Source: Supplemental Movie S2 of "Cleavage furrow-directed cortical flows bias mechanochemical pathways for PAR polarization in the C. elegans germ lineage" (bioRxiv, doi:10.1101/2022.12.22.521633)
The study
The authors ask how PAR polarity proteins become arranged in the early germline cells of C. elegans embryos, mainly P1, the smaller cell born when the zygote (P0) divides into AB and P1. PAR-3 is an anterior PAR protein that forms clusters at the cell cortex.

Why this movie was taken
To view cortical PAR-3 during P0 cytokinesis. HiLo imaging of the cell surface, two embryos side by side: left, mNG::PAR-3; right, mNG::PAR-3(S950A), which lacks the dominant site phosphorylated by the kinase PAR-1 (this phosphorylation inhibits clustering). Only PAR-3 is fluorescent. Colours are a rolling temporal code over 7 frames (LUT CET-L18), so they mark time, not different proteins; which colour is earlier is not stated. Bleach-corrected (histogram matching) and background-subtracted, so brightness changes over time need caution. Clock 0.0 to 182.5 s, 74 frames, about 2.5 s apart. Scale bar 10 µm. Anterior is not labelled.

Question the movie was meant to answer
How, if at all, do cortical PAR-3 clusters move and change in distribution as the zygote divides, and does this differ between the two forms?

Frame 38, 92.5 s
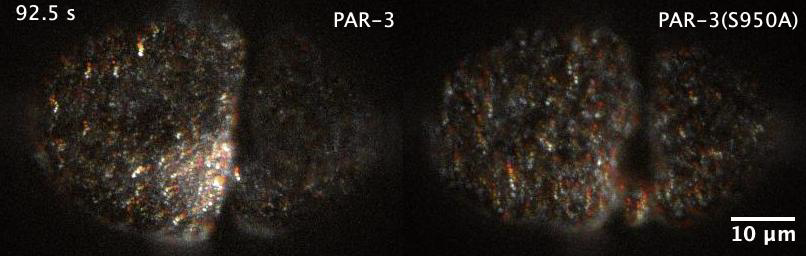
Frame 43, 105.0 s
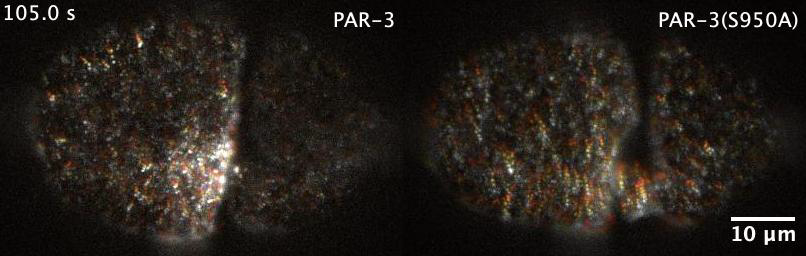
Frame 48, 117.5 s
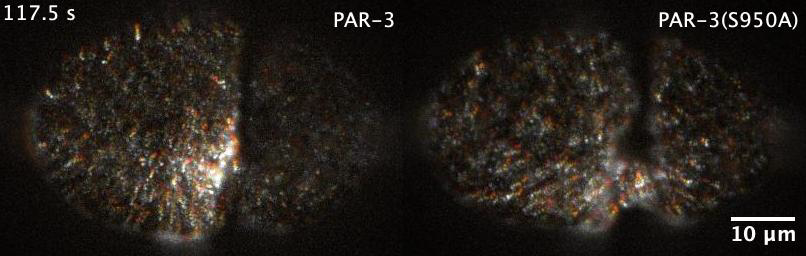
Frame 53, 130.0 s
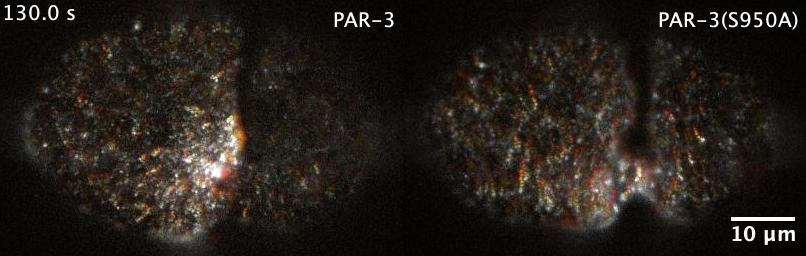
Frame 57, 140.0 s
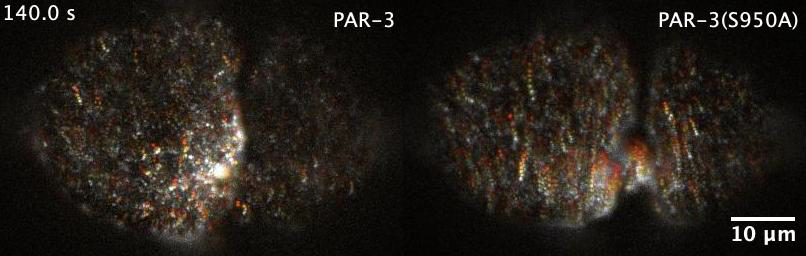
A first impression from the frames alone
Both daughter cortices converge on a local sink at the contact site, as near mirror images. Seen: at about 112-125 s mutant AB and P1 traces fan toward the bridge from opposite sides, which neither drift nor rolling can produce. Wild-type AB traces fan toward its patch at about the same clock time. Inference: a local contractile focus, such as late eccentric ring closure or the forming contact, draws in cortex from both cells. The coincidence in the two embryos could mark a common cytokinetic stage or be chance, because alignment of the clocks is not stated.

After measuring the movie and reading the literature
Both daughter cell surfaces flow toward cleavage furrow
In one dividing worm egg, the surfaces of both new cells briefly stream toward the furrow from opposite sides while everything also rolls sideways, which looks like ordinary furrow-directed flow and not a special point sink.

Three tests the explanation needs cannot be run on this movie: locating myosin, seeing the ring in volume, and aligning embryos by stage. The cause is therefore untested, and every count comes from one S950A and one wild-type embryo.

The motion is real in the S950A embryo. The blue channel of the colour code is nearly single-time, and flow measured from it recovered known speeds in synthetic movies. At 115-120 s lower AB cortex moved right at 5.5-5.9 um/min and lower P1 left at 4.2-5.6. Independent spot tracks agree on direction: 31/45 AB and 15/19 P1 inward, against 17/46 and 16/18 at 95-107 s. They give lower speeds, so direction is firmer than speed. The outline hardly moved, so drift or rolling alone cannot explain it.

The sink is overstated. Convergence is along the embryo axis (dvx/dx -0.58 to -0.65 per min), with little across it (dvy/dy -0.01 to -0.29). Two uniform directions fit as well as a point; the point reaches the bridge only after a common upward roll is subtracted. Nor is it unique: both lower boxes move inward at over 4 um/min in 6 of 35 windows, five of them at 25-50 s. P1 moves left in 32 of 35 windows; AB is what changes.

Wild type is mixed. At 110-120 s two-sided convergence is weak, but the AB flank alone converges modestly near its patch. Its strong bursts fall earlier. A shared stage is not shown.

The best reading is furrow-directed flow from both sides tilted by a roll. Published maps of 93 zygotes show flow into the ring from both sides, faster on one side early and on the other late (PMC6063732). Opposed flows of about 6 um/min, and rotation under compression, are also known (PMC6803361). Mounting on 18.8 um beads makes compression-linked roll plausible, by inference. Late eccentric closure fits, but rests on one burst, and rolling could itself bring that side into view.

The source paper's Fig. 4B already marks tracks toward the ingression site from both cells, and Figs 5-7 carry the same model. It does not plot the timing, roll or divergence. The three other movies are midsections and cannot test it. What remains new is slight: a late return of AB flow in one embryo, and a 35 s rhythm significant in one of four series.

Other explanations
(a) Drift or pure rolling: rejected as sole cause, since AB and P1 vx are opposed while the outline is almost still. Rolling supplies the shared vertical part. About 3%.
(b) Projection of curved cortex turning inward at the furrow plus rotation: PMC6063732 warns that its speed profile is affected this way. It can inflate dvx/dx but does not explain AB motion that appears and fades within about 20 s. About 10% as main cause; not excluded without volumes.
(c) A true point-like contractile focus (forming contact or midbody) drawing cortex from all directions: against it, weak dvy/dy and cortex above the furrow moving away upward; for it, the roll-subtracted point falls by the bridge. About 12%.
(d) A common stage in both embryos at 112-125 s: weakly supported at best. Wild type has a modest AB-flank fan but weak two-sided convergence, and spot tracks there are 27/46 AB and 10/15 P1 inward. Clock alignment is unstated.
(e) An S950A effect: cannot be tested, one embryo per form.

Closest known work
Nearest, opened: PMC6063732 (passages), an averaged cortical flow map from 93 zygotes: flow into the ring from both sides, compression along the axis perpendicular to the ring, faster on top early and at the bottom late. Same: two-sided, one-axis convergence, strongest on one side late. Differs: NMY-2, averaged, no superposed roll.
Opened: PMC6803361: opposed longitudinal flows of 6 and 6.5 um/min, rotational flow under compression, furrow-directed flow after rupture, asymmetric midbody. Same: rolling with longitudinal convergence. Differs: NMY-2, no PAR-3, no fan described in the passages read.
Opened: PMC10709429 (passages): ring-directed flow tied to eccentric closure; compression-induced rotation confounds leading and lagging sides.
Seen in search only: PMC7394549 (chiral counter-rotating AB-lineage flows), PMC10238861 (PAR advection in the zygote).
Left as new: only the timing in one embryo, a short late return of AB flow against nearly steady P1 flow.

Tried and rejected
First flow pass (lag 1, no temporal filter) was biased toward zero; replaced by temporal high-pass and lag 2, checked on synthetic movies. Whole-field divergence minima fell near embryo edges, not at the bridge, in every panel; replaced by fixed boxes with bootstraps. Raw common-point fit is no proof of a sink. Mirror cosine is not diagnostic. Spot tracking (3,689 tracks of 4 or more frames) confirmed direction but not speed. My earlier wordings that wild type shows no event at the same clock and that P1 alone is steady were too broad and are narrowed. The 35 s rhythm holds in 1 of 4 series.

